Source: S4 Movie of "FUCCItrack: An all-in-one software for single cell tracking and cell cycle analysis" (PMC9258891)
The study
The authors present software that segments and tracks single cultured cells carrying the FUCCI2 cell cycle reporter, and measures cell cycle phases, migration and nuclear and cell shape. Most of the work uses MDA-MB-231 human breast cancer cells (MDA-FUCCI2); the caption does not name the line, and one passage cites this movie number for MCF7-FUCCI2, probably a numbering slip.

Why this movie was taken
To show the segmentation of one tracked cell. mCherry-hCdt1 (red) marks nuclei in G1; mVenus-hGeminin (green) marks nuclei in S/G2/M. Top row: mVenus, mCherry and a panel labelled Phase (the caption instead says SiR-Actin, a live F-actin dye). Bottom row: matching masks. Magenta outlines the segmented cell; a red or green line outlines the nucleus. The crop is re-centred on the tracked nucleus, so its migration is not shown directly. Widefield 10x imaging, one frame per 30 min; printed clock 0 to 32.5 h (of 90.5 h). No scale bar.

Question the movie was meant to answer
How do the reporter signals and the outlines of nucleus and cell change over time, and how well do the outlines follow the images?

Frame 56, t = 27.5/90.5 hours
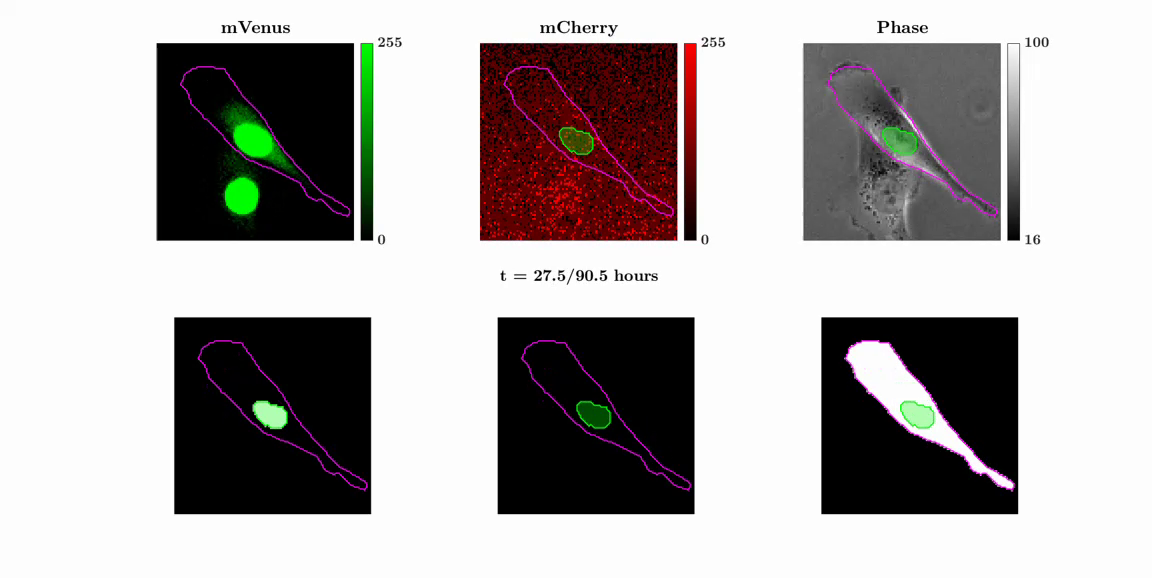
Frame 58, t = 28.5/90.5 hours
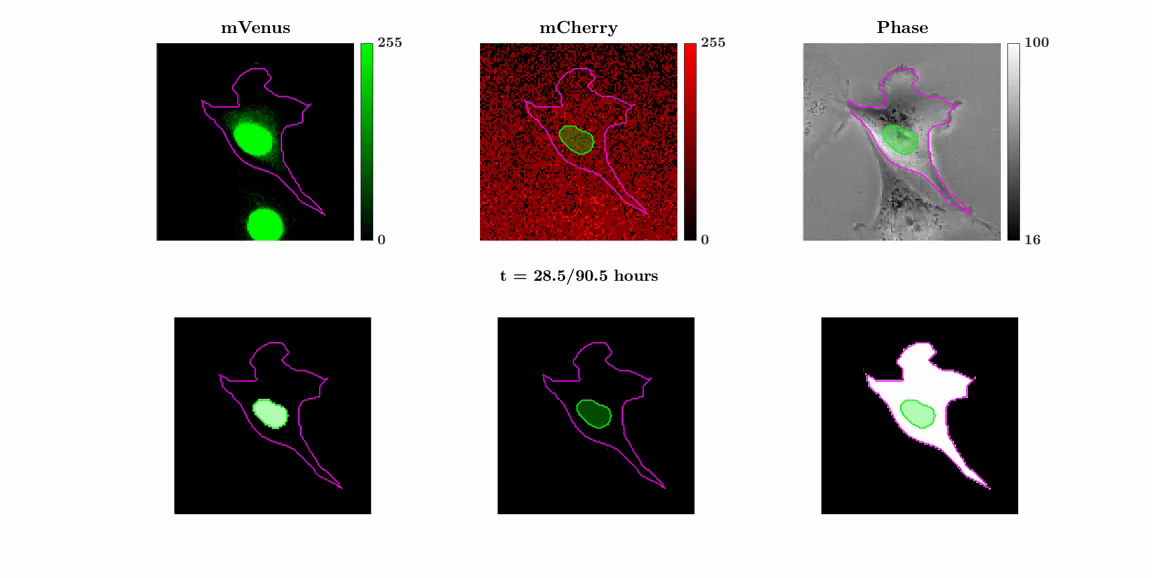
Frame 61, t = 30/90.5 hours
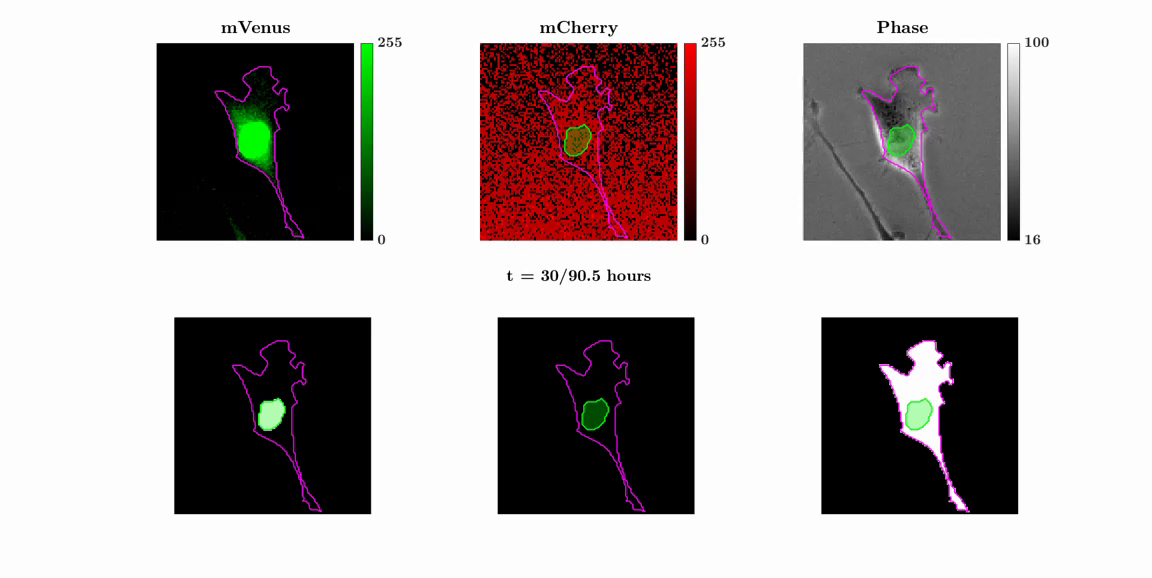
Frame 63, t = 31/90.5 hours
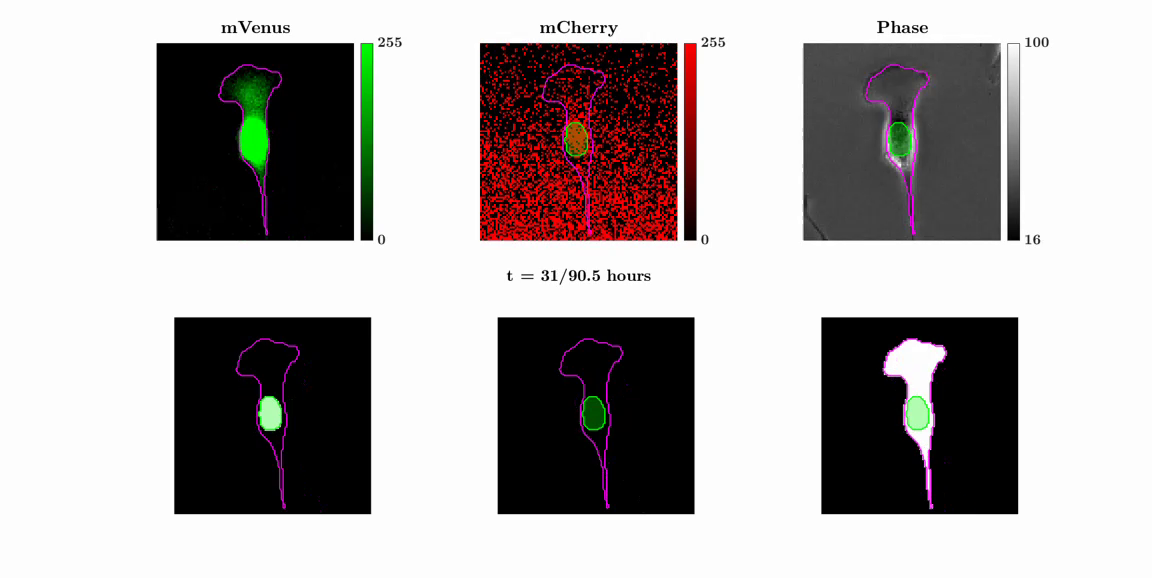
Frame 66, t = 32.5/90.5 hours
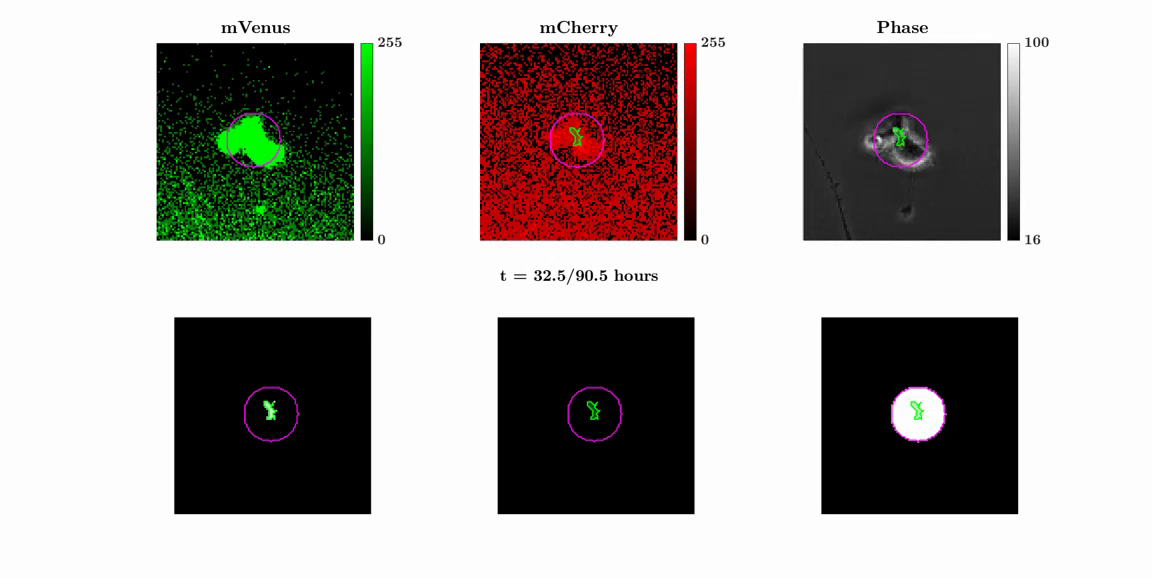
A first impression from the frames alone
At mitotic rounding the stretched cell recoils to its rear anchor. Seen: at 31 h the cell has a fan, narrow neck and long thin tail with no neighbour body in view. At 31.5 h it is a sphere beside the neighbour. The companion movie in my notes puts the sphere about 73 µm behind the last nuclear position. Established: adhesions are dismantled at mitotic entry. Inference: the front lets go before the tail, so the surviving rear adhesion sets where the cell divides. If general, tail anchoring would place daughters back along the path and could bias dispersal.

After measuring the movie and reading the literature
Dividing cancer cell jumps backward, then partly returns
In one of six cell roundings examined, a crawling breast cancer cell that balled up to divide landed about 72 micrometres behind its last position, 46 micrometres short of its vanished tail tip, and then moved about 27 micrometres forward again before dividing.

The claim does not generalise on the data at hand: 1 of 6 scored roundings jumps rearward, and 0 of the 5 independent ones. The decisive test, fast imaging of adhesions in tailed cells with the tail cut, cannot be run here. What follows concerns one cell.

The jump is real. The main movie is re-centred, so I used S1, which shows the same cell and neighbour in fixed coordinates with a scale bar. A static speck beside the path stays put within 1 px. Before mitosis the cell was extremely drawn out: it had just moved 30.5 um forward in one interval, with a broad front fan and a thin tail reaching far behind. Half an hour later it was a sphere 71.9 um behind its last nuclear position, next to the neighbour, which itself moved only about 19 um. The first nucleus vanished as the sphere appeared, so a tracking swap is unlikely.

A rear-directed displacement is therefore seen; a rear anchor is not. By 31.5 h no tail is visible. The sphere sits 46 um from where the tip had been and to one side, touching the neighbour's process. By 32 h, still round, it has moved 27.5 um forward, and it divides 38 um behind the 31 h nucleus and 68 um from the former tip. The division site lies 14 um from the midpoint between front and tip, which suggests re-centring, but it is 49.5 um from the outline's area centroid, so that idea is weak too. A small mVenus-positive fragment appears to have moved with the sphere, so it is not a fixed anchor.

In the other movies, the S5 parent rounded about 16.5 um towards its front lobe, three other S5 cells shifted 2-8 um, and the S2 cell about 21 um towards its broader end relative to debris. None had such a tail, so tail dependence is untested. Other spheres drifted only 1-4 um per interval, so the return is unusual; tether pull, flow and neighbour contact cannot be separated.

The paper draws the track in S1 without comment, and the re-centred Fig 5A hides the jump. Abrupt motion in MDA-MB-231 mitosis is already reported (PMC4049640), and tethering by retraction fibres with return to the mother footprint is known (PMC7614879). What may be new is only the direction and partial return relative to a long tail, seen once: a new case of a known kind. A useful test is one-minute imaging of tailed cells, scoring sphere position against front, tip and midpoint.

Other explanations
(1) Collapse plus passive displacement of a loosely held sphere by medium flow or handling, 27%: the post-rounding 27.5 um step and the fragment that moved with the sphere show mobility. Against: four other spheres drift about 1-4 um per 30 min; speck and neighbour show no jolt. (2) Pull by, or adhesion to, the neighbour, 13%: the sphere at 31.5 h is 39 um centre to centre from the neighbour and touches its process, so its resting place may reflect that cell. Not excluded. (3) Tracking swap to another cell, 4%: the 31 h nucleus disappears, one mVenus-positive sphere appears, and the neighbour and the red cell are continuous; entry or exit outside the narrow S1 crop cannot be formally excluded. (4) Stage drift or crop error, under 1%: static speck.

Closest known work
Nearest opened: PMC4049640 (passages read). MDA-MB-231 tracked at 2 min; abrupt changes in cell body geometry and motion during mitosis are unique to this line among three, and abrupt motion from rapid contraction of focal adhesions can cause loss of tracking. Same line and kind of behaviour; left as new is only the direction relative to a tail and the partial return, in one cell. PMC7614879 (passages read): retraction fibres tether mitotic cells, daughters re-occupy the mother footprint, oncogenic Ras severs fibres; same tether idea, in MCF10A, no tail-directed recoil in the passages read. Abstracts only, not opened: PMC9106588 and PMC6122981, CDK1-driven adhesion disassembly at mitotic entry; PMC4910015, edge retraction during rounding correlates with the spindle axis, not with division position.

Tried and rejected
Stage or crop jump (static speck). Sphere at the tail tip (46 um short, tail gone). The small mVenus-positive fragment below the sphere as a fixed rear anchor: about 19-20 px below the sphere at 31.5 h and about 30 px below at 32.0 h, so its lab position moved forward with the cell; a by-eye estimate that assumes it is the same fragment. Settling at the area centroid (49.5 um off). Generality: S2 and S5 roundings do not go rearward; S2 polarity is uncertain because the cell was nearly bipolar and its nucleus drifted towards the narrow end beforehand.

